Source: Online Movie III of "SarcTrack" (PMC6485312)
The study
The authors develop software that tracks fluorescently tagged sarcomeres in videos of beating cardiomyocytes made from human induced pluripotent stem cells, and use it to measure contraction and relaxation.

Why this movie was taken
It belongs to a comparison of cells with and without electrical pacing. The cells are at day 30 of differentiation and carry GFP on titin (TTN-GFP, green), which labels the sarcomere Z-discs; one sarcomere lies between two neighbouring Z-discs. Small clusters of 2 to 4 cells were filmed with a 100X objective at 32-37 °C. The file opens with a clip labelled "Unpaced" and ends with one labelled "Paced"; the two show different fields. Pacing in the study was 1 Hz from a manual electrode. Original recordings lasted 5 s at 30 frames per second or more; the playback speed of this file is not stated. No scale bar or clock is printed.

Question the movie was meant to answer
How do the cells and their sarcomeres move without and with electrical pacing, and do the two conditions differ?

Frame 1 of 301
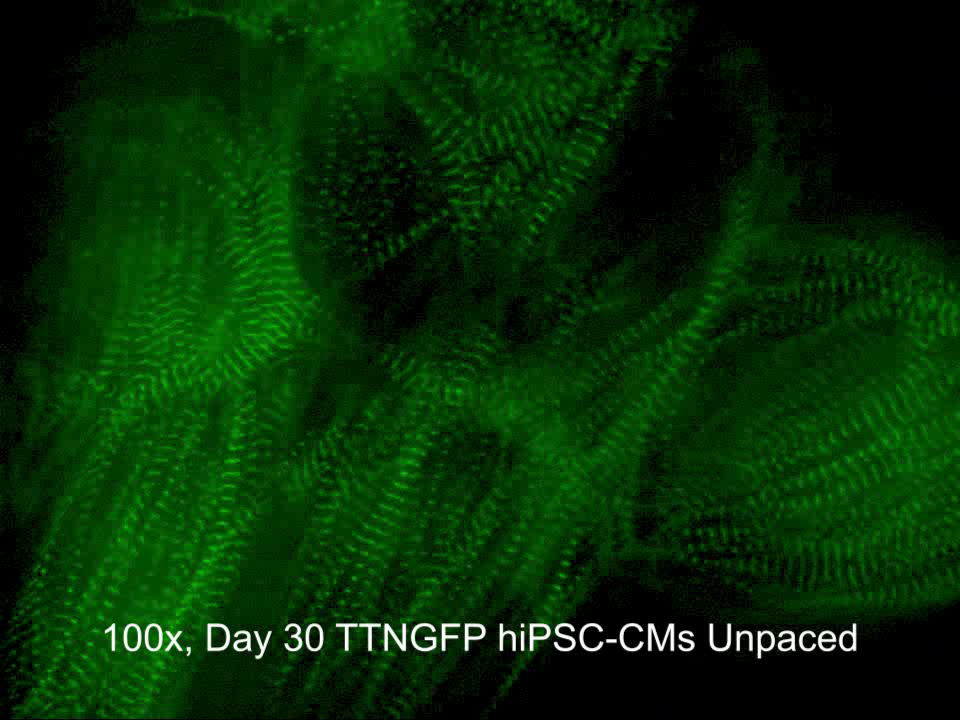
These cardiomyocytes, grown from human stem cells, have built the contractile machinery of heart muscle by day 30. TTN-GFP marks their Z-discs, which appear as rows of short bars crossing each myofibril; the span between neighbouring bars is one sarcomere. In cardiomyocytes generally, an action potential lets calcium in and triggers further release from internal stores. Calcium binding to troponin then frees actin for myosin, the Z-discs are drawn together, and as calcium is pumped away titin's elasticity helps restore length. Immature hiPSC-cardiomyocytes commonly fire on their own, so the unpaced clip asks what rhythm and shortening they produce by themselves, and the later clip what an imposed 1 Hz stimulus does.

The myofibrils here are striated but only locally aligned. They run in parallel along the elongated cells, fan and turn where bundles converge near the cluster's centre, and curve along the edge of the rounded cell. A narrow striated bundle extends from the convergence past that cell, so shortening will probably pull in several directions at once. Dimmer, hazy areas may hold myofibrils out of focus rather than lacking sarcomeres. A single frame cannot show whether the cells are resting or mid-beat; later Z-disc spacing must decide that.

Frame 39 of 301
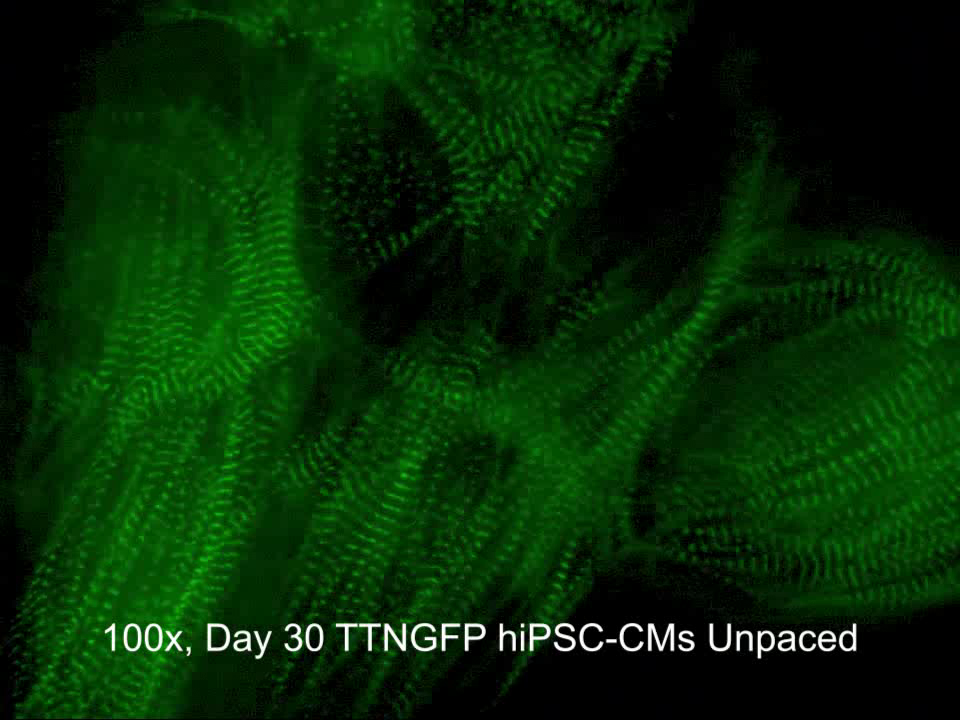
The unpaced cluster rests, then beats once on its own, and every cell in view takes part. Z-disc spacing is steady for about 20 frames. The narrow bundle, the rounded cell, the elongated cells and the convergence then all begin to shorten within one or two frames of each other. In well-aligned rows of the bundle and the elongated cells, sarcomeres lose about a tenth of their length over some five frames; many other rows shorten less. The bundle's outer fork is pulled most of a sarcomere length toward the convergence, while the dotted area beside the upper cell's rows hardly moves.

Such a simultaneous start suggests one action potential spreading quickly through coupled cells, probably by gap junctions, and releasing calcium in each. Voltage and calcium are not shown, and no stimulus was applied in this clip.

The shortened state is held for over ten frames, and relaxation is uneven. The rounded cell has already lengthened by the current frame, whereas the bundle and the elongated cells are only partly recovered. The gradual dimming is probably bleaching, not titin loss.

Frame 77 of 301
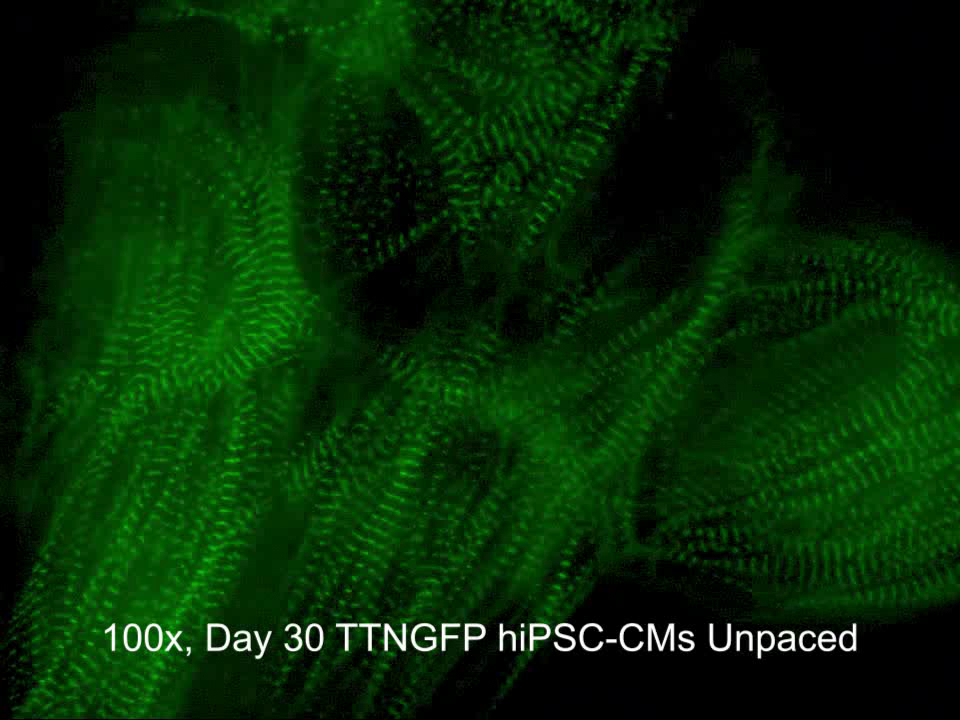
The whole unpaced cluster finishes relaxing and then rests, which confirms the earlier shortening as a complete spontaneous beat and not drift. Over roughly the first ten frames, Z-discs in the narrow bundle, the convergence, the upper cell and the elongated cells separate and return close to the spacing they had before the beat. The rounded cell is ahead of them; some of its rows are briefly longer than at rest while neighbours are still shortened, so those neighbours may be stretching it.

Calcium is presumably being pumped back into the stores and out of the cell. Myosin then lets go of actin, and titin and the stretched attachments restore sarcomere length. The return to the same positions shows that the cells stay anchored and recoil elastically.

For the rest of the interval, nearly 30 frames, Z-disc spacing is constant everywhere, as expected in diastole. One beat gives a duration but no rate yet.

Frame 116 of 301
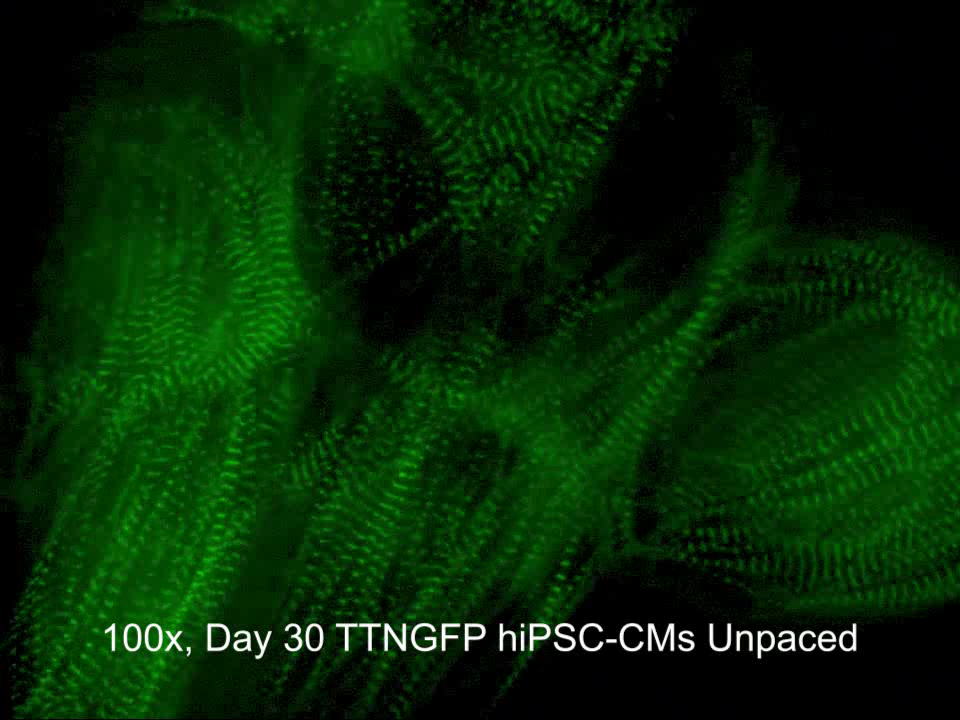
The unpaced cluster rests, beats a second time, and has almost relaxed again by the current frame. Spacing stays at its resting value for about 15 frames. Then the bundle, the rounded cell, the upper cell, the elongated cells and the convergence all start shortening within a few frames, and the best-aligned rows again lose about a tenth of their length. The pattern repeats the first beat closely: the rounded cell lengthens first, while the elongated cells and the convergence hold their shortening for longer.

The two beats begin about 71 frames apart, with some 40 frames of rest between them. Repetition in the same regions, in the same order and to the same depth points to a spontaneous pacemaker-like rhythm, with an action potential and calcium release driving each beat, although neither is measured. It also suggests that the uneven movement is set by stable features such as myofibril direction and anchorage.

One interval cannot show regularity. If the clip runs in real time at 30 frames per second, it corresponds to about 2.4 s, or 25 beats per minute.

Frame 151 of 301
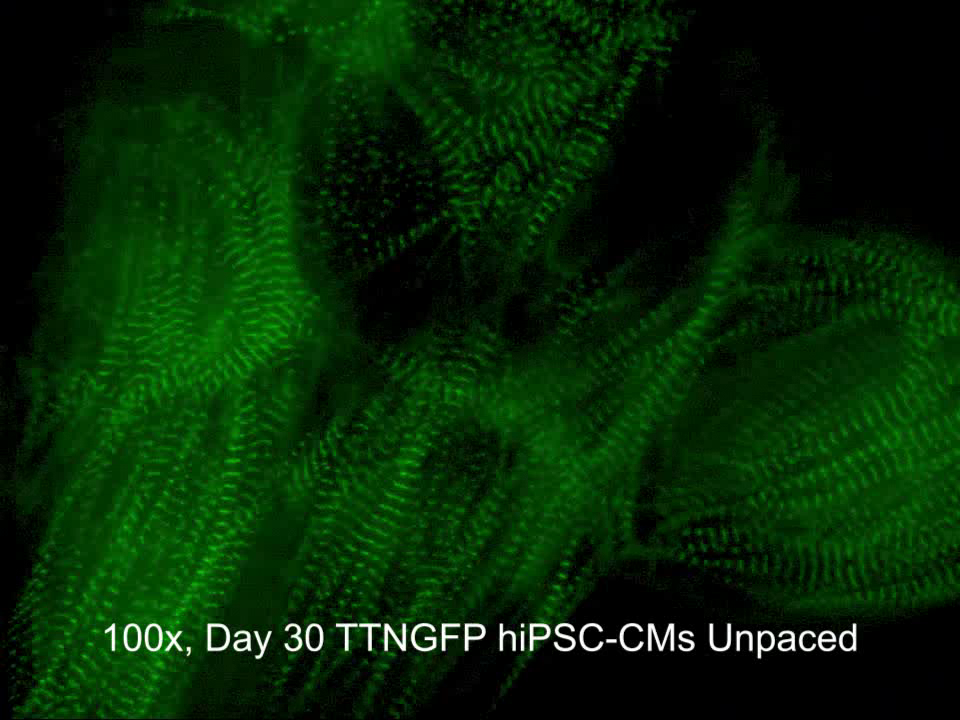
The unpaced cells complete the relaxation of their second beat within the first few frames and then stay in diastole to the end of the clip. Z-disc spacing in the narrow bundle, the rounded cell and the elongated cells returns to the value seen before both beats and stays constant through the current frame. The bundle is not shortening again: its Z-discs keep their resting spacing, and its fork stays extended.

In this quiet state calcium is presumably low and few cross-bridges pull, while titin and the attachments hold sarcomere length. That the cells return to the same length after each beat shows no lasting contracture or slippage of the myofibrils.

By now about 30 frames of rest have passed, less than the roughly 40 that separated the first two beats, so the absence of a third beat is consistent with the same slow rhythm. Two beats are still too few to show that the rhythm is regular.

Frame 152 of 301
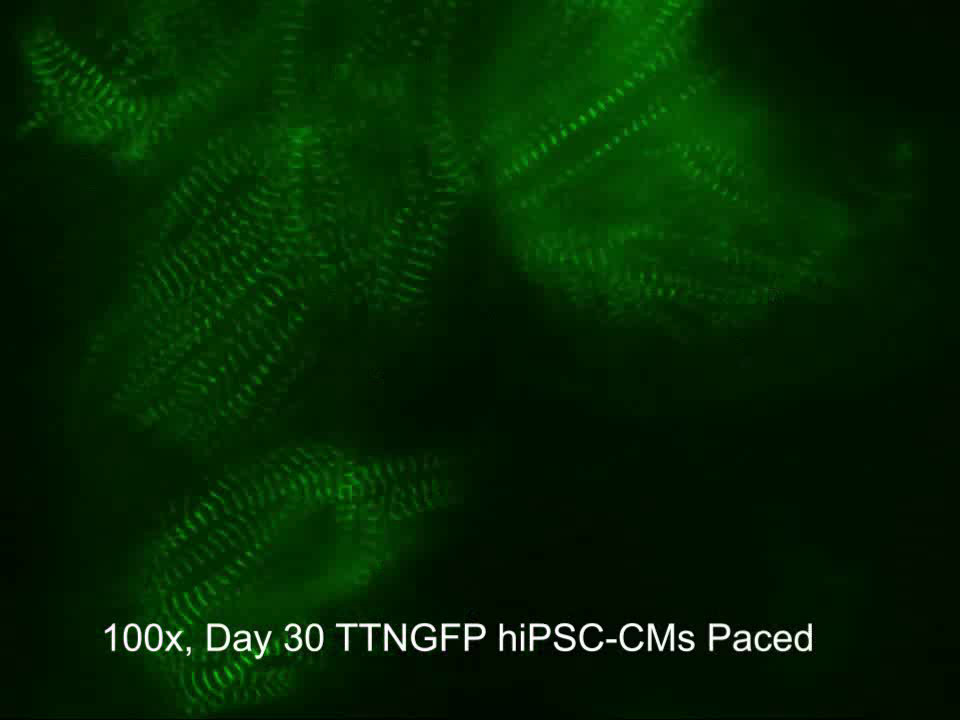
The paced clip now shows a different group of cardiomyocytes, so the change is a switch of sample, not a response of the unpaced cells. At 1 Hz, each pulse should depolarise the membranes enough to open voltage-gated sodium and calcium channels, imposing a shared rhythm if every pulse captures.

These cells have also built striated myofibrils, but arranged differently. One elongated cell packs many parallel rows of Z-discs, favouring shortening along one axis. The cell below it curves its myofibrils around a dim centre and sends a short bundle sideways, so its force should be spread in several directions. The neighbour across the gap has two straight, isolated rows over haze, probably from myofibrils out of focus. The free borders may allow large displacement.

Z-discs are resolved, but one frame cannot reveal contraction phase or capture. If playback is 30 frames per second in real time, capture predicts a twitch about every 30 frames.

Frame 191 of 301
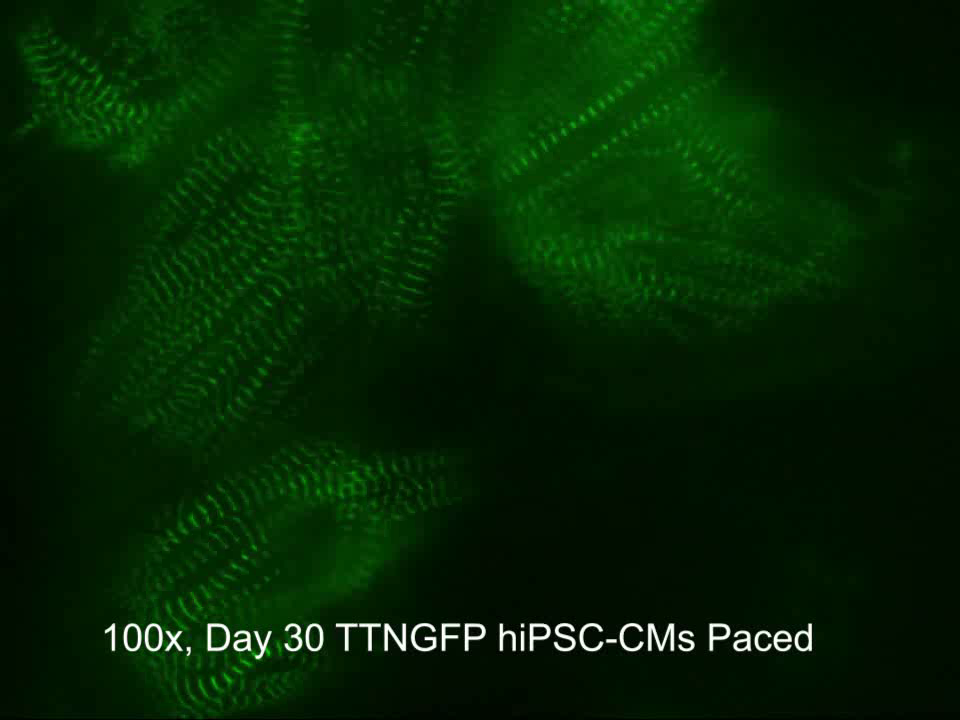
The paced cells begin the clip already contracted, relax, rest, and are just starting to move again at the current frame. At first, sarcomeres in the curved cell are about a tenth shorter than at rest, and the elongated cell and the neighbour across the gap are also displaced. The curved cell and the neighbour spread back between roughly the eighth and eighteenth frames: the sideways bundle slides outward by about half a sarcomere, and the elongated cell's tip moves out slightly. Z-disc spacing then stays constant for about 20 frames, as in diastole.

Calcium removal probably lets myosin detach, while titin and the stretched attachments restore length. Recovery in separated cells within a few frames fits a common stimulus, but the unpaced cluster also beat as one, so synchrony alone does not show that the pulses capture.

In the current frame the ends of the curved cell have just begun to shift inward. If this continues, the rest was only about half as long as in the unpaced clip.

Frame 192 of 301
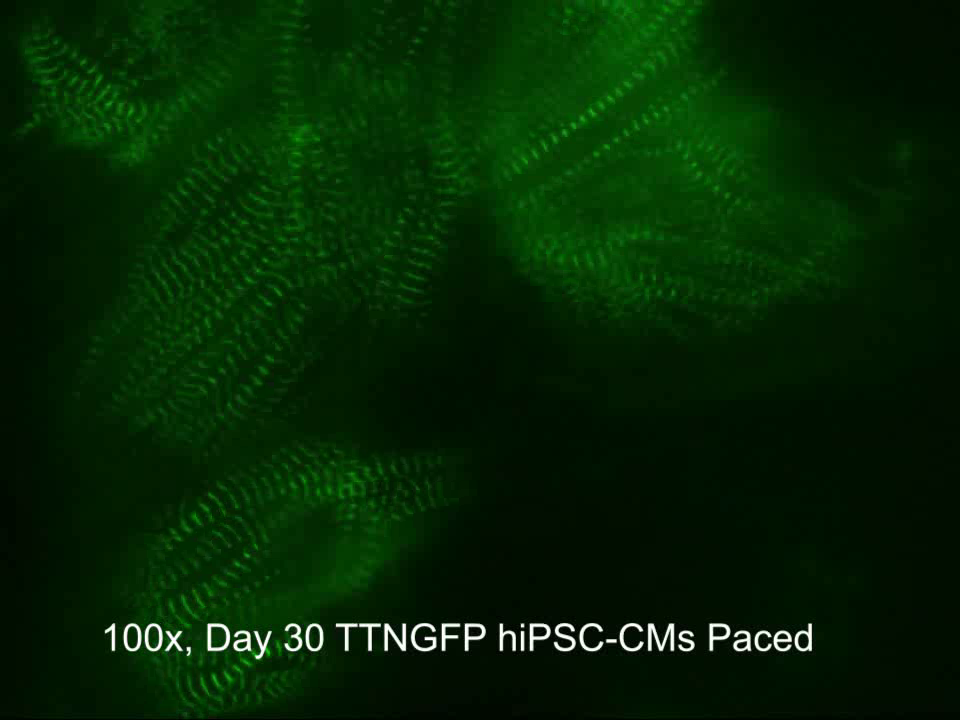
The paced cells are now contracting: the slight shift of the previous frame has become a clear inward movement in all of them. The curved cell leads, with both ends drawn toward its centre and its sarcomeres already about 3% shorter than at rest. Sarcomeres in the upper part of the elongated cell have shortened by about 2%, and the neighbour's Z-disc rows are displaced too.

A membrane depolarisation has presumably just triggered calcium release, and myosin heads are beginning to pull the Z-discs together. Because cells separated by a gap start within about one frame of each other, a common electrical pulse is a likely trigger, although the stimulus is not marked and unseen contacts could also carry the signal.

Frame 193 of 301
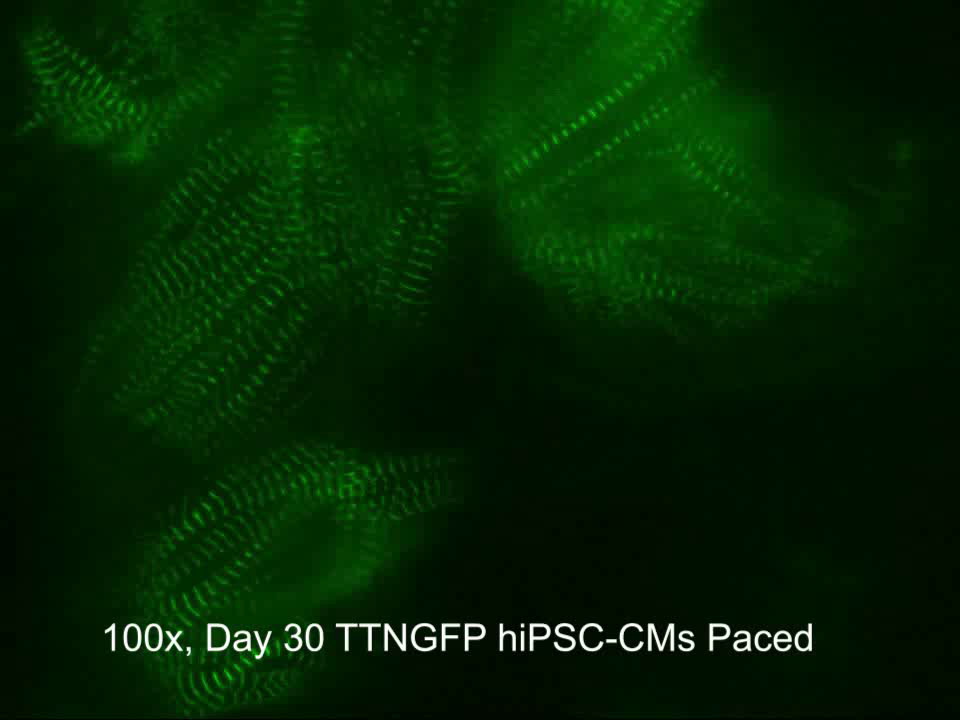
The paced cells continue the same contraction, and it is shared by all the cells in view. Sarcomeres in the curved cell are now about 5% shorter than at rest, and those in the elongated cell's upper rows about 4%. The curved cell's sideways bundle has been pulled inward by over a third of a sarcomere length, and its opposite end has moved further. Across the gap, the neighbour's straight myofibrils are also shortening by a few percent, so the softening of some of its lower rows is part of real movement.

Myosin is presumably still recruiting cross-bridges as calcium rises. The elongated cell's tip moves little although its upper sarcomeres shorten, which suggests that the tip is held by its attachments or that sarcomeres near it give way.

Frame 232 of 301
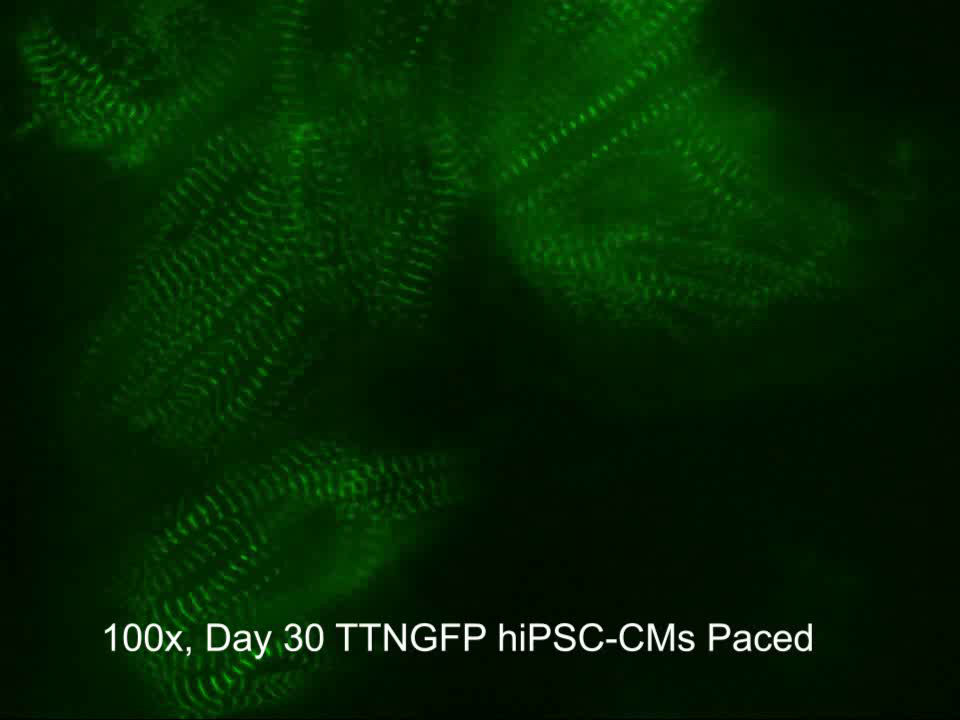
The paced cells complete a whole beat and then rest. Shortening deepens over the first several frames until well-aligned sarcomeres in the curved and elongated cells are about a tenth shorter than at rest, while the curved cell's ends and the neighbour's margin are drawn inward. All the cells then relax and are back at resting spacing about 20 frames after the beat began. The remaining 20 frames or so are quiet, as in diastole.

Relaxation is not uniform. The elongated cell's upper rows lengthen first and for a few frames become several percent longer than at rest, while the curved cell is still shortened. Sarcomeres that let go early are probably stretched by others that still pull; in other hiPSC-cardiomyocytes, sarcomeres pull against one another and some overextend as contraction ends [PMC13574337].

Calcium is presumably rising and then being pumped away, with titin limiting the stretch and restoring length. The beat resembles the contraction seen as this clip opened, so the paced cells are beating repeatedly.

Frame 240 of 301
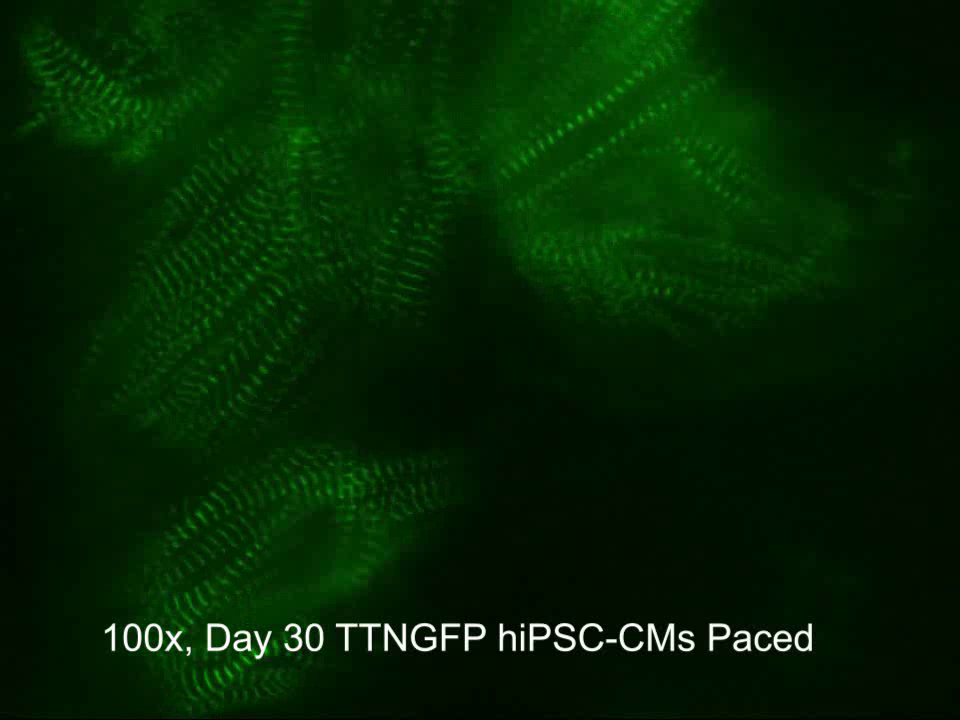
The paced cells contract again together. The curved cell, the elongated cell and the neighbour across the gap all start shortening in the first frame of this interval. By the current frame, well-aligned sarcomeres are about a tenth shorter in the curved cell and about 8% shorter in the elongated cell. The neighbour's upper straight myofibril also shortens by roughly 5%.

The sequence matches the previous beat: an abrupt start in every cell, then a slower approach to peak shortening. Presumably each beat follows a fresh depolarisation and calcium release, with myosin pulling the Z-discs together until calcium begins to fall.

This beat begins about 41 frames after the last one, whereas the unpaced beats were about 71 frames apart. If both clips play at the same speed, the paced cells are beating faster. In real time at 30 frames per second the interval would be about 1.4 s, longer than the nominal 1 s between pulses. Either playback is slowed or the cells did not follow an exact 1 Hz rhythm.

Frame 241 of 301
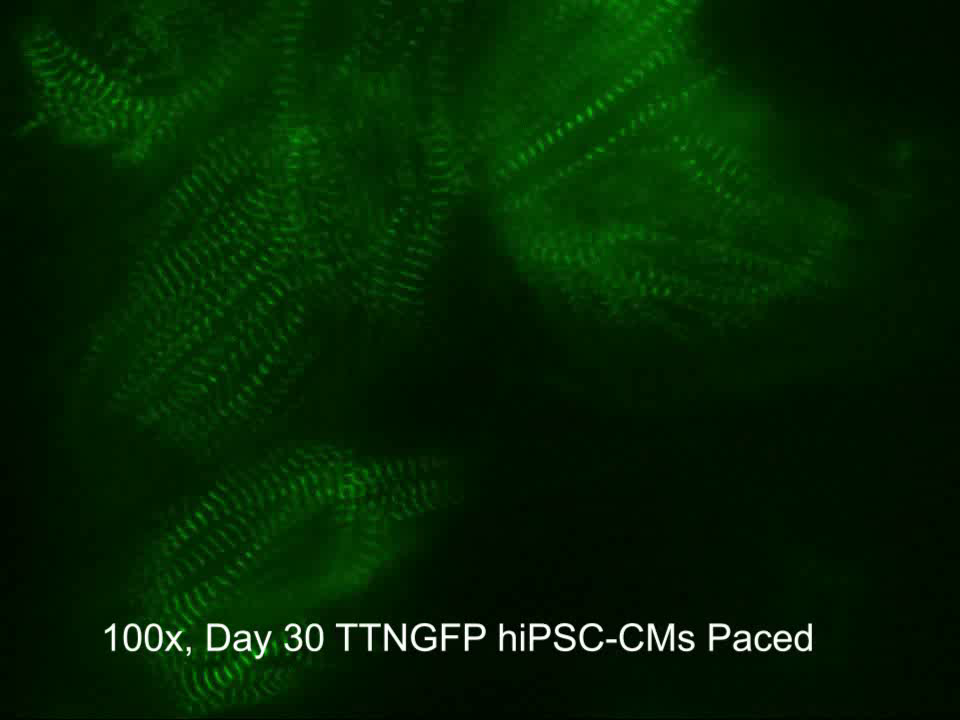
The paced cells are near the peak of their contraction, so little changes over this single-frame step. Sarcomeres in the curved cell stay about a tenth shorter than at rest, and those in the upper part of the elongated cell about 9% shorter. The curved cell's ends and the neighbour's straight myofibrils also remain drawn in. Some fine Z-disc rows look coarser from video compression, but the Z-disc crowding itself is real and was already present in the frame before.

Active force is presumably close to balanced by the stretched attachments, titin and resisting neighbours. The cells are therefore still because they are holding a contraction, not because they are resting; length alone does not show the force.

